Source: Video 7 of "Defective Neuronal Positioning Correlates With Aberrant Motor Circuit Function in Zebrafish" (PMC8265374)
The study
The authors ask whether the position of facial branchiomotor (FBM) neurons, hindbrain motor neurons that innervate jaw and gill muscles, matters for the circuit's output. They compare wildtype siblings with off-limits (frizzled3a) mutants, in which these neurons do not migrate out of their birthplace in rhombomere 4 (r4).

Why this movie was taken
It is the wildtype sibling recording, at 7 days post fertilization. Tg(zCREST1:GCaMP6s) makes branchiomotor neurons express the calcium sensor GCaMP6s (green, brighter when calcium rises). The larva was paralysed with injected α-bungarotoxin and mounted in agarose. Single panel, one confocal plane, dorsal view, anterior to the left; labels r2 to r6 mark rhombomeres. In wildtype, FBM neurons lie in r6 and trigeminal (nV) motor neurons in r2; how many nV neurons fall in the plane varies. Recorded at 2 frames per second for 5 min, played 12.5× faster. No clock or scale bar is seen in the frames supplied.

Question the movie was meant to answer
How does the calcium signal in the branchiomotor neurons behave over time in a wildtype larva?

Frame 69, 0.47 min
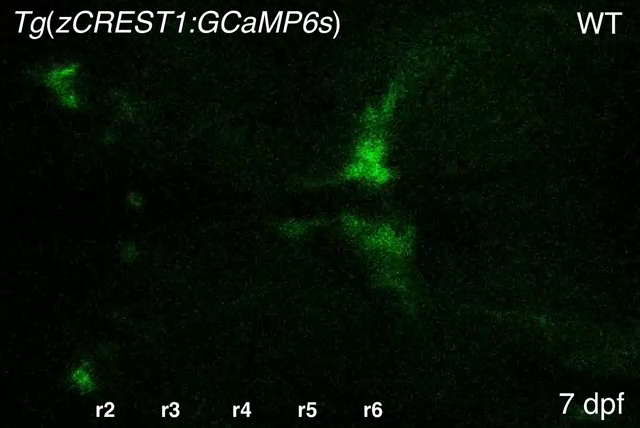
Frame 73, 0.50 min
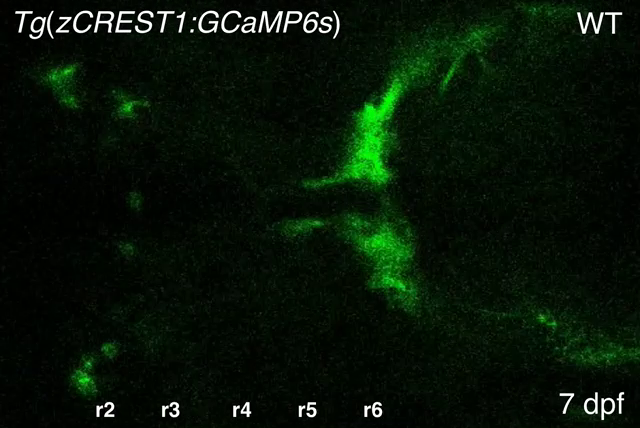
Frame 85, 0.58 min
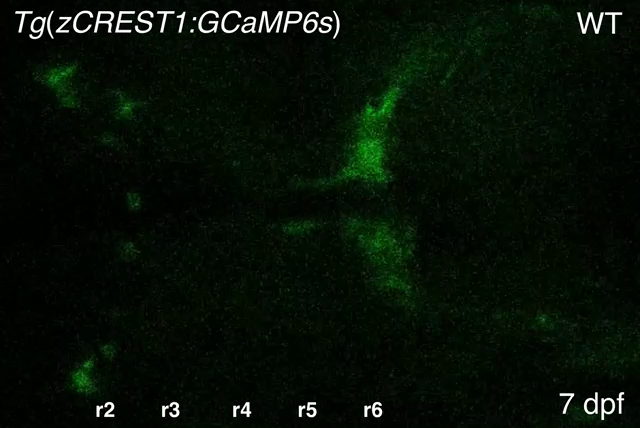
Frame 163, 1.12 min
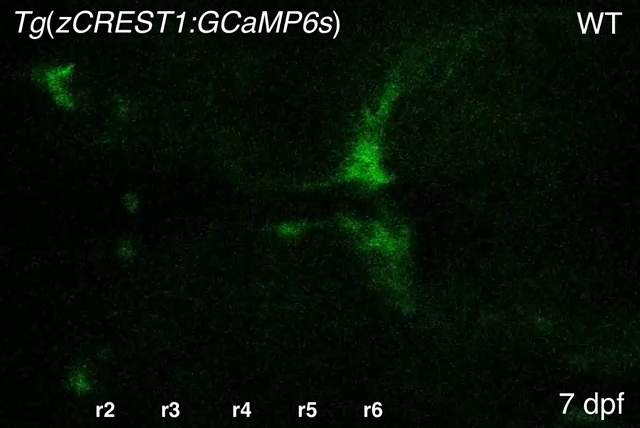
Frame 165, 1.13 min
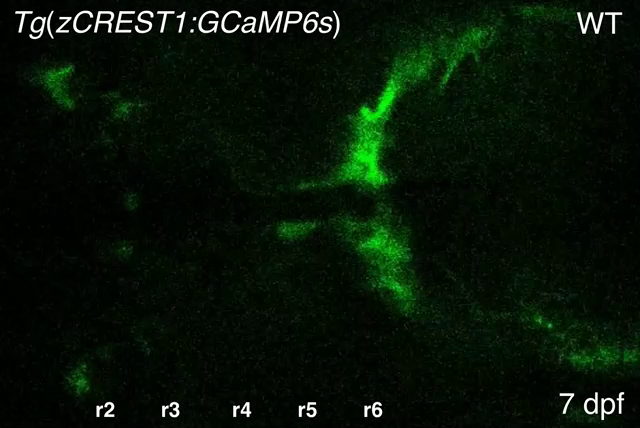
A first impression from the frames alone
A lone r5 cell, short of r6, shares the activity of the medial r6 cells and has facial-like processes. Frames: the cell follows the medial cells of both pools, brightest at 2.57 min. At 4.71 min fine processes show, one arching forward and laterally toward r4. It resembles the process on the opposite side that runs through r5 and bends laterally near r4. No matching cell body is seen on the other side. Inference: it may be an FBM neuron that stopped early yet joined the medial circuit, so its timing would be set by identity or by long dendrites more than by final position. That is a natural within-animal test of the study's question.

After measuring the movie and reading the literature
One r5 cell fires with midline r6 cells
In one normal zebrafish larva, a single nerve cell lying a segment short of the facial motor cluster brightens in step with the cells of that cluster nearest the midline, but the movie cannot tell whether it is a facial motor neuron that stopped early or an efferent neuron to the ear or lateral line.

First, what could not be tested: the cell's axon target, an efferent marker, a z-stack and other wildtype larvae. Everything below rests on 1 cell in 1 larva.

Facial branchiomotor neurons are born in r4, migrate to r6 and leave their axons behind, so each facial root runs forward through r5 and bends sideways in r4. Here one soma-sized cell lies in r5 beside the midline, visible throughout, with no twin across the midline in this plane.

Its calcium trace matches medial r6 cells on both sides: 0.90 with the opposite pool, 0.85-0.93 with its own, against 0.49-0.62 for other r6 regions and 0.44 and 0.19 for trigeminal clusters. The match holds in both halves and without the largest event. Of 45 soma-sized r6 patches, 14 reach 0.80 and 24 stay below 0.60.

Some measurements limit this. All pools join 12-14 of the 14 events, so participation is not selective. Event sizes over all 14 do not rank significantly with any pool. They rank with medial r6 only after splitting at the focus change, a split made afterwards, and lower trigeminal cells also match in the first 6. The selective part is the shape and relative size of the response, not when it occurs.

A short branched process away from the midline carries the cell's own signal (t = 7.3), so it is probably a dendrite. The forward arch fits the cell and pools equally (0.22, 0.22, 0.26). It has the course of the facial root (Fig. 3A) and may be the axons of the whole lower pool; it is not evidence of identity.

A facial neuron that stopped short (about 45%) is barely ahead of an octavolateral efferent (about 40%). In one study, about 90% of 22 mosaically labelled wildtype facial cells reached r6, yet 678 of 678 did in unmanipulated embryos. The same driver labels r4-derived efferents, and in adults these lie at the midline in the facial area. The cell's best-matching r6 patches include the most midline ones, so the reference cells may include efferents too.

In the one other movie, the olt mutant also has an r5 spot, following facial pools (0.86-0.88) and trigeminal cells (0.76-0.78) alike. Broad hindbrain drive may explain synchrony there.

I found no mention of the cell in the paper, and its figures for this experiment plot pooled traces. Nearest opened is PMC5055392: r5 position is known there, activity is not. What remains new is one trace from an unidentified cell: a lead, not a test of position against identity.

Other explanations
1) Octavolateral (ear/lateral-line) efferent neuron, about 40%. FOR: the zCREST1 isl1 driver labels r4-derived otic and lateral line efferents; in adults isl1:GFP efferents lie in the very midline in the facial area; the cell matches the most midline r6 patches best, which could include efferents. Established knowledge, not a tool result: these axons can share the facial exit, and efferents follow fictive motor commands. AGAINST: high correlation extends over 14 of 45 r6 patches, probably too much area for a few efferents (inference).
2) Member of a normal r5 group just outside the plane, about 10%. FOR: single plane, focus drift; an r5 spot also in the olt movie. AGAINST: none in Fig. 3A at 48 hpf.
3) Abducens or other motor cell, about 4%: adult abducens nuclei contain isl1:GFP cells; facial-locked timing argues against.
4) Artefact, about 1%: soma-sized, cell-specific branch signal, unlike the strand behind it.
Shared hindbrain drive (not an identity rival): all pools join 12-14 of 14 events, so synchrony alone cannot assign the cell to a circuit.

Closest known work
NEAREST OPENED: PMC5055392. zCREST1 isl1 driver; FBM scored in r4/r5/r6; wildtype 678/678 in r6, mosaic wildtype controls 90.3% of 22; r5 cells common when Cadherin-2 is blocked; efferents labelled. Same: partial r5 position. Differs: embryos, no activity. LEFT AS NEW: a calcium trace from one unidentified r5 cell in a 7 dpf wildtype larva.
PMC4798406 (opened): wildtype FBM reach r6 by 48 hpf; 'partially migrated (r5)' is a standard class in chimaeras; no activity.
PMC2857861 (opened): FBM migrate along earlier axons; no activity.
PMC3281908 (opened): looptail mouse, respiratory rhythm survives failed facial migration.
PMC6399416 (opened): isl1:GFP midline efferents in adults.
PMC8255702, PMC6947483, PMC8545859 (opened, passages only): efferent anatomy and motor-linked modulation.
McArthur and Fetcho 2017 (NOT opened; not found; known only through): facial circuit resilient to failed migration in llk and pk1b mutants. It is the closest in idea and may hold relevant single-cell data that I could not check.

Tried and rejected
Pool bleed-through: rejected; a nearby background patch changes little and the branch has cell-specific signal. One event driving the match: rejected, 0.78-0.87 without it. Chance overlap of bursts: rejected by circular shifts. Event participation as evidence of selectivity: failed, every pool joins 12-14 of 14. Event-size ranking over all 14: not significant; within halves it favours medial r6, but the split was made afterwards. Assigning the arch to the cell by regression: failed; a first ridge trace in a check jumped to noise, so fixed paths were used. Twin across the midline: none in plane. olt movie as a negative control: failed, it has an isolated r5 spot.

